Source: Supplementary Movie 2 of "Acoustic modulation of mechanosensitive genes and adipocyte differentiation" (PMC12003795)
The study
The authors use a vibrational transducer, with a plastic diaphragm touching the culture medium, to send audible-range sound directly to cultured mouse cells. They ask whether and how cells respond, looking at gene expression, cell shape, signalling and differentiation.

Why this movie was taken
It is a processed version of a live recording (Supplementary Movie 1) of C2C12 mouse myoblasts expressing EGFP-Lifeact, a label for actin filaments, under a 440 Hz sine-wave sound at 100 Pa. A matching pair of movies shows cells in silence. Images were taken on a confocal laser-scanning microscope every minute for 60 min, with line scans and z-stack projections averaged to reduce disturbance from the vibration. Consecutive images were then subtracted: green marks area expanded in 1 min and red marks area retracted in 1 min. The colours are therefore computed changes, not two fluorescent markers. Single panel, 202 by 202 pixels; no clock or scale bar is visible in the frames supplied.

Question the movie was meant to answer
Where and how much does the cell edge expand or retract from minute to minute while the sound is on, and does this change over the hour?

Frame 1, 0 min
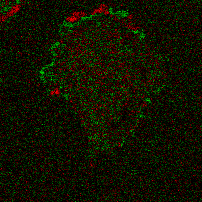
A C2C12 myoblast crawls and spreads by remodelling actin at its margin. In migrating cells generally, Arp2/3-driven branching pushes a thin lamellipodium outward, adhesions to the substrate hold the gains, and myosin contraction with actin disassembly pulls weakly held stretches back. Lifeact binds filamentous actin, so minute-to-minute subtraction shows where actin-rich edge was gained or lost. The experiment asks whether 440 Hz pressure oscillation, far faster than protrusion cycles, shifts this balance, perhaps through adhesions or membrane tension.

At the start, the cell is already polarised in its edge activity. Its broad, rounded margin carries nearly all the strong change, while the opposite, tapering part shows only scattered small gains, suggesting a stable, perhaps trailing, region. Along the active margin, retracting patches alternate with advancing ones, so neighbouring segments are regulated locally rather than moving as one front. Behind the largest retractions lies a thin band of gain, probably actin gathering as the lamellipodium withdraws or folds back into a ruffle, rather than true outward growth. One flank mainly advances in a small lobe. A neighbouring cell is also losing edge. The fine speckle inside the cell is mostly subtraction noise, and one interval cannot yet reveal any effect of sound.

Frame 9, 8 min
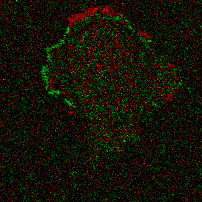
The myoblast is cycling its broad front between advance and withdrawal while building a new lobe on one flank. Actin-rich edge gained along the front at 7 min is largely lost by 8 min, so that lamellipodium was probably weakly adhered, and actomyosin pulled it in or it folded back as a ruffle. The thin gain just inside this retraction, seen also at the start, supports actin gathering behind a withdrawing edge.

The flank that was already lobed switches from patchy loss to a nearly continuous rim of advance at 8 min, while the front retracts, so the two margins are out of step. The opposite flank, quiet at first, gains edge repeatedly from about 3 to 7 min, fastest at 5 to 7 min, and bulges outward by over a tenth of the cell's width before showing small losses. Each step is about as quick as those at the front; the difference is that successive gains add up with little loss between them, which suggests a better-anchored protrusion. The tapering end stays weakly active.

Such switching within minutes is ordinary for migrating cells; without the silent control, it cannot be credited to sound.

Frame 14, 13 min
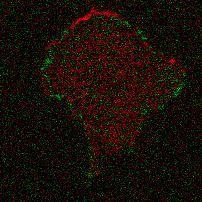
The myoblast keeps its front and lobed flank cycling in near opposition, with little net gain at either. The lobe advances through 9 min, is pulled back at 10 and 11 min, and pushes out again at 12 min. The front does the reverse, rebuilding at 10 to 11 min and withdrawing at 12 to 13 min. A cycle of roughly four minutes fits lamellipodia that extend by actin polymerisation, fail to anchor, and are drawn back by myosin. The alternation could reflect competition for actin or Rac activity, or coupling through membrane tension, but two turns could also coincide by chance.

The opposite flank still creeps outward by small, repeated gains, supporting firmer adhesion there. The thin tail process also lengthens, by nearly a tenth of the cell's width, with repeated small gains at its tip. The tapering end is therefore extending slowly, not only trailing.

At 13 min Lifeact signal drops across the whole cell body while the outline holds, so this is probably a brightness or focus shift rather than contraction. None of this yet isolates a response to sound.

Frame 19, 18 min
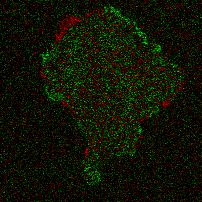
The myoblast breaks its front into smaller, independently timed protrusions. After the 13 min withdrawal, the tip of the front makes only a brief gain at 14 min and loses it at 15 min. The shoulder toward the lobed flank then builds a lamellipodium from 15 to 17 min, and most of it collapses as a broad patch at 18 min. That is slow assembly followed by fast loss, as expected if new actin-rich edge fails to anchor and is pulled in or folds back. The opposite shoulder meanwhile starts advancing in patches at 17 min and becomes a nearly continuous rim at 18 min, so activity probably moves to the other side of the front.

The lobed flank makes small gains while the front also gains at 16 min, which weakens my earlier idea of front–lobe alternation. The bulging flank now flickers without clear growth, so its firmer anchoring is also less certain.

The tail process gains signal toward its tip, perhaps by swelling locally, although Lifeact brightening across the whole cell contributes.

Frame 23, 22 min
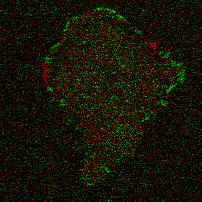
The myoblast keeps remodelling its front, now in short, thin strips with little net gain, while its tail process spreads. The shoulder that advanced at 18 min makes only scattered gains at 19 min, then loses a strip of edge at 20 min and a compact patch at 22 min. Its new lamellipodium probably anchored poorly there too. The front's tip retracts overall during 19–21 min and rebuilds as a continuous rim at 22 min. The bulging flank also loses edge at 20 min and advances again at 22 min, while the lobed flank gains at 21 min and partly withdraws. Protrusion at several separate sites at once argues further against simple front–lobe alternation.

The tail tip widens steadily to at least one and a half times its 18 min breadth and grows a small flap toward the bulging-flank side. The whole cell also brightens at 19–20 min, but its outline broadens too, and the widening continues once brightness settles. This favours real local spreading, perhaps a small lamellipodium, and makes my early reading of this end as a stable trailing region less secure. Sound's contribution remains unresolved.

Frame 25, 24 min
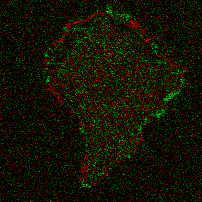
The myoblast's protrusive activity is probably moving sideways along its edge as well as switching on and off in place. As the tip withdraws the rim it rebuilt at 22 min, the adjacent shoulder, on the bulging-flank side, pushes out a broad lamellipodium at 23 min. By 24 min much of this is lost, leaving thin, spike-like losses that may be filopodia or retraction fibres, while new gains appear next to it toward the tip. Protrusions that travel along the perimeter are known in spreading and migrating cells, and are often modelled as excitable actin dynamics, in which branching spreads to neighbouring edge and a delayed inhibition follows [PMC3914813]. Independent nearby bursts could look the same over two intervals.

The bulging flank loses edge on its front-facing side at 23–24 min but gains patches on its tail-facing side at 24 min, so the bulge may be shifting rearward. The lobed flank mostly pulls in. The tail retracts along its lobe-facing side with only a small gain at its end. On its other side, however, a thin, Lifeact-poor sheet is filling the notch between the tail process and the blunt corner of the cell body. Spreading at this end has therefore changed place rather than stopped.

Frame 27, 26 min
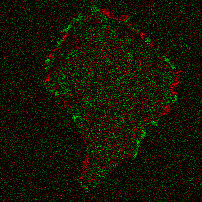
The myoblast's protrusive activity continues to travel along its edge, strengthening the case for lateral spread. On the bulging flank, gains step toward the tail each minute, reaching the side of the tail's base by 26 min. The outermost bulge withdraws at 25 and 26 min, and a patch gained on its tail-facing side at 25 min is lost a minute later. At the front, tip edge gained at 24 min is pulled back while gains pass to the shoulder nearer the lobed flank, reversing its 24 min retraction.

The two zones move in opposite directions around the perimeter, away from the shoulder that burst outward at 23 min. Actin nucleation may be spreading both ways to adjacent membrane while inhibition, or spent adhesions, lets myosin withdraw the edge behind it; separate bursts remain possible.

The tail's side regains edge at 25 min and loses it at 26 min, so its earlier retraction was a fluctuation rather than the start of detachment.

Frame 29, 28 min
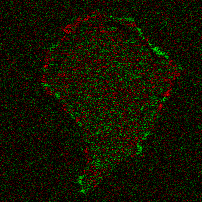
The myoblast carries protrusion from its front into the lobed flank, then starts afresh at the opposite shoulder. Gains near the lobed flank at 26 min become a run of patches along it and toward the tail at 27 min, while the front behind them withdraws more broadly by 28 min. This supports lateral spread, although by 28 min the lobed flank shows only mixed, weak change, so the wave probably fades.

The bulging flank quickly loses a patch gained at 26 min as one compact retraction at 27 min, suggesting a poorly anchored edge. The tail base beside it gains at 26 and again at 28 min with little loss between, so the steps tailward may be slowing into local growth.

The front shoulder that burst outward at 23 min forms a new, nearly continuous rim at 28 min, perhaps because actin nucleation there has recovered from inhibition. The tail tip regains edge lost at 26 min, consistent with fluctuation.

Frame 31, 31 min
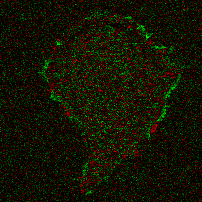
The myoblast is shifting its strongest protrusion to the tail-facing side of the bulging flank. That stretch turns from small losses at 28 min to a strong advancing strip at 29 min. By 31 min, in the next interval, a nearly continuous rim reaches the outermost bulge, while the strip's tailward end has withdrawn as a compact patch. Protrusion now extends toward the front, opposite to the earlier tailward steps, so lateral spread, if real, has no fixed direction. With a single step to go on, a separate burst is also possible. The thin gain inside the lost patch again suggests actin gathering as the edge folds or is pulled in.

The tail-base corner loses edge at 29 min where it gained at 28 min, but the stretch between it and the bulge keeps nearly all the ground gained since 25 min. Local growth there thus holds although its corner fluctuates, and the concave gap behind the bulge is filling in. The front shoulder gains in patches at both times with little loss, perhaps because new adhesions hold it. The lobed flank retracts at 29 min and re-advances at 31 min, while the tail tip only fluctuates.

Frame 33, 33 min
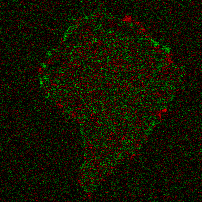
The myoblast stops advancing along its recent rim but keeps most of the ground, and starts small protrusions elsewhere. On the bulging flank, the strong rim of 31 min shrinks toward the outermost bulge at 32 min and is faint by 33 min. Part of its tailward stretch is pulled back as compact patches at 32 and 33 min, while the edge lost at 31 min begins to refill. The rim did not travel on as a wave toward the front, yet this side still lies about as far out as at 31 min, so adhesions probably secured most of the new edge.

The shoulder nearer the front gives up much of its 31 min gain by 33 min, which weakens my idea that new adhesions were holding it; gains now sit further toward the bulge, partly where edge was lost a minute earlier. The lobed flank advances along its tail-facing side at 32 min, then loses part of that gain. The nearby front shoulder forms a thin arc of gain at 33 min, perhaps as actin nucleation restarts there. The tail's side gains briefly at 32 min and then quiets.

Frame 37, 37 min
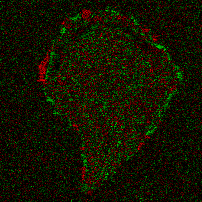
The myoblast gains lasting ground on the tailward part of its lobed flank while the outermost lobe builds and collapses. Gains appear beside the tail base at 34 min and closer to the lobe at 35 min, and this tailward margin keeps moving out through 37 min. Edge on the outermost lobe persists to 36 min before it collapses as the broadest retraction of this interval at 37 min. The thin gain just inside it fits actin gathering as a poorly anchored lamellipodium folds back or is pulled in. Release is therefore local, probably where adhesions failed, and the neighbouring tailward edge seems better held.

The bulging flank's tail-facing side retracts at 34 min, still partly at 35, then re-advances as a nearly continuous rim at 36 min that largely continues at 37 min. Edge there recovers within about two minutes. The shoulder beside it loses a compact patch at 36 min and refills it at 37.

The tail loses edge repeatedly on its lobe-facing side (34, 35 and 37 min), but its opposite side keeps filling toward the cell body, so the tail as a whole does not narrow. Protrusion now engages most of the perimeter, but sound's role remains untested here.

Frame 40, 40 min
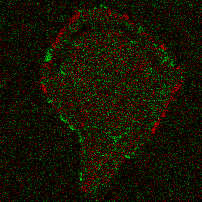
The myoblast withdraws from both sides of its broad body by 40 min, while its rear margin on the lobed side keeps advancing. The bulging flank's tail-facing rim, strong at 36–37 min, advances more weakly at 38 min, stalls at 39 min and retracts as a long, almost continuous strip at 40 min. That loss takes back about half of the recovery made since 34 min, so only part of this edge was retained; polymerisation probably slowed before myosin pulled the rest in. The front shoulder toward the lobed flank gains patches at 38 min and loses a long strip by 40 min.

The lobed flank refills part of its collapsed edge at 38 min, loses some of it at 39 min and advances nearby at 40 min. A gain just tailward at 39 min is also lost within a minute, so actin assembly restarts readily there but adhesion probably lags.

Further tailward, the margin beside the tail base moves outward at every step from 38 to 40 min, continuing the growth begun at 34 min. These thin gains accumulate although they are less conspicuous than the strips at the front, so the cell is spreading where its edge flickers least. The tail's lobe-facing side also regains patches at 39–40 min.

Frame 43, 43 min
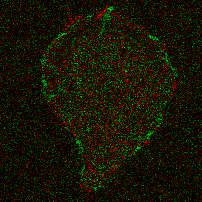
The myoblast reverses part of its 40 min withdrawal, and along much of the front the recovered edge is still in place a minute later. From the front's tip to the shoulder beside the bulging flank, it builds a nearly continuous rim at 42 min. By 43 min that rim has mostly stalled rather than retracted, and gains have moved toward the bulge, into edge lost at 41–42 min. The bulge's tail-facing side refills in patches, and the lobed flank regains edge after a compact loss at 41 min. Actin assembly thus restarts within a few minutes of a loss.

At the tail base on the lobed side, gain steps tailward from 41 to 43 min with small losses following behind, renewing support for lateral spread there. Net growth of that margin continues.

The tip narrows to a point as edge beside it retracts for three minutes. At 43 min Lifeact gain lies on its bulge-facing side and runs inward as a thin streak, perhaps an anchored filopodium or a folding ruffle shifting sideways.

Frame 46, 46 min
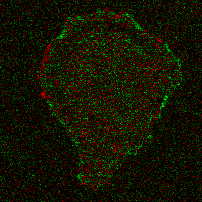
The myoblast blunts its pointed front as a small protrusion travels around the edge toward the bulging flank. Lifeact gain steps away from the tip each minute from 43 to 46 min, with loss close behind, which supports lateral spread, although a ruffle sliding sideways would look similar. The inward streak gained at 43 min is lost at 44 min, making a stable, anchored filopodium less likely.

The front-facing side of the bulge advances throughout, and its outermost edge regains within three minutes all that it lost at 40–41 min, perhaps because adhesions there hold the new edge. Its tail-facing side instead loses a compact patch at 44 min and a long strip at 45 min. By 46 min the part nearest the bulge is re-advancing, so actin assembly restarts within about a minute.

The lobed flank builds a strong rim at 45 min, but loses a strip along most of that stretch at 46 min while the adjoining shoulder gains. Tailward of it, the margin beside the tail base keeps creeping outward. Retention of new edge thus remains local; the tail tip changes little.

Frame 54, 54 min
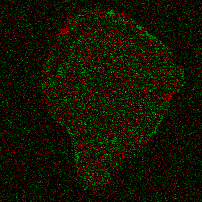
The myoblast sends a wave of edge remodelling from its lobed flank toward the front, the clearest case yet for lateral spread. The outermost lobe collapses at 47 min, with a thin gain just inside; it stays low at 48 min, and loss shifts frontward at 49 and 50 min. New actin-rich edge follows, forming a strong, nearly continuous rim on the lobe at 50 min, then on the shoulder at 51 and 52 min, with gains near the tip by 53–54 min. The lowest edge position passes from lobe to front shoulder in about two minutes, and withdrawal trails behind the new rim, so the lobe ends slightly inside its 46 min outline. Recovery was probably renewed Arp2/3 nucleation spreading to neighbouring membrane, with adhesion again too weak to hold it. The unbroken minute-by-minute order makes separate bursts less likely.

The bulging flank behaves independently: its tail-facing side gains at 47 min, loses a patch at 50 min and forms a rim nearer the tail by 54 min, while its outermost edge creeps outward and the shoulder before it gains a long, thin strip. The tail only fluctuates. Edge gained per minute is now about a third below its first-half level while losses are only slightly lower, so the two balance and the cell's spreading has levelled off. Whether sound matters to this slowing cannot be told here.

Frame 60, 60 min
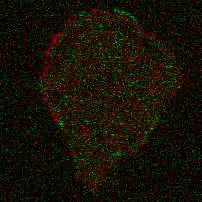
The myoblast regrows its lobed flank and sends protrusion tailward along it, opposite to the 47–54 min wave, so lateral spread is supported again but has no fixed direction. A long strip of this flank withdraws at 55 min, while gain begins at the adjoining front shoulder. A strong rim forms there at 56 min, reaches the outer lobe at 57 min and its tailward part at 58 min. By 60 min loss runs along most of this stretch, with a small gain surviving at its tailward end. Arp2/3 nucleation probably spreads to neighbouring membrane while weakly adhered edge behind is pulled in.

The bulge's tail-facing side loses edge at 55–57 min, then partly refills. The tail narrows as its bulge-facing side withdraws from 55 min onward, so part of the sheet beside it is given up. Beside the tip, a compact new lamellipodium pushes out by 60 min as the adjoining shoulder retracts, leaving an indentation. The whole cell also dims at 60 min, which exaggerates loss in that last interval.

Under continuous sound, the edge keeps turning over to the end, but more gently than in the first half hour and with gains and losses nearly equal. This fits a cell that has finished most of its spreading; one sounded cell cannot show whether sound drove it.

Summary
The myoblast spreads over the hour while remodelling its margin through local cycles. In migrating cells generally, Arp2/3-driven actin assembly pushes out a lamellipodium, adhesions hold it, and myosin pulls back what is poorly held; here these causes are inferred. The cell's outline, measured in the matching unsubtracted Lifeact movie, encloses about 45% more area at the end, nearly all gained by about 46 min. One flank bulged outward at about 3–7 min and kept that ground. The thin tail process lengthened from about 9 min, widened at 18–22 min and was joined to the cell body by a thin sheet from about 23 min. The gap behind the bulge filled at about 24–32 min, and the margin tailward of the lobed flank crept out from about 34 min. The front and outer lobe were the busiest edges but gained least: the front shoulder collapsed at 18 min and the lobe at 37 and 47 min. Protrusion sometimes passed along the edge, frontward at 47–54 min and tailward at 55–58 min. From 55 min the tail narrowed.

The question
The movie largely answers this. Strong change lay mainly at the front, its shoulders and both flanks, in changing patches; gains at the rear were thinner but accumulated. Single strips were a few per cent of the cell's width. In the first half hour, gained plus lost area came to about 6% of the cell per minute, with gains exceeding losses; after 46 min it was under 4% and the two balanced. Gains fell by about a third, losses less. A brightness drop at 13 min and dimming at 60 min distort the differences there. The one silent cell in the paired movies kept its area (net change about 1%) and showed no such decline, at about 8% of its smaller area per minute. This does not show that sound caused the spreading: it is one cell per condition, and they differed in size and shape from the start.

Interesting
First, activity and lasting gain were separated. The front arc moved most from minute to minute yet ended only about 3% of the cell's starting width further out, whereas the margin tailward of the lobe moved least and gained about 18%. Adhesions may mature better at the rear; confidence in the pattern is good, in the cause low. Co-imaging paxillin and Lifeact in many cells in sound and silence, then perturbing focal adhesion kinase, would test it.

Second, protrusion spreads laterally. Across the whole hour, movement at one place tended to be followed a minute later by the same movement nearby, in either direction, more than expected by chance, though weakly. The silent cell did this too, so it needs no sound. Lateral waves occur in many spreading cells, possibly through excitable actin branching [PMC3914813]. Faster edge maps with the Arp2/3 inhibitor CK-666 would test this.

Third, thin Lifeact gains lay just inside large losses (8, 11, 37 and 47 min). Withdrawn edge may fold back or be compressed. In the unsubtracted movie, Lifeact in the cell's centre falls by about 40% over the hour while a band just inside the margin keeps about 90% of its signal; transverse arcs, which elsewhere assemble from short actin bundles made at the lamellipodium [PMC3718327], could explain it. Unprojected z-stacks with labelled myosin II and membrane would separate folding, thinning and arc assembly.

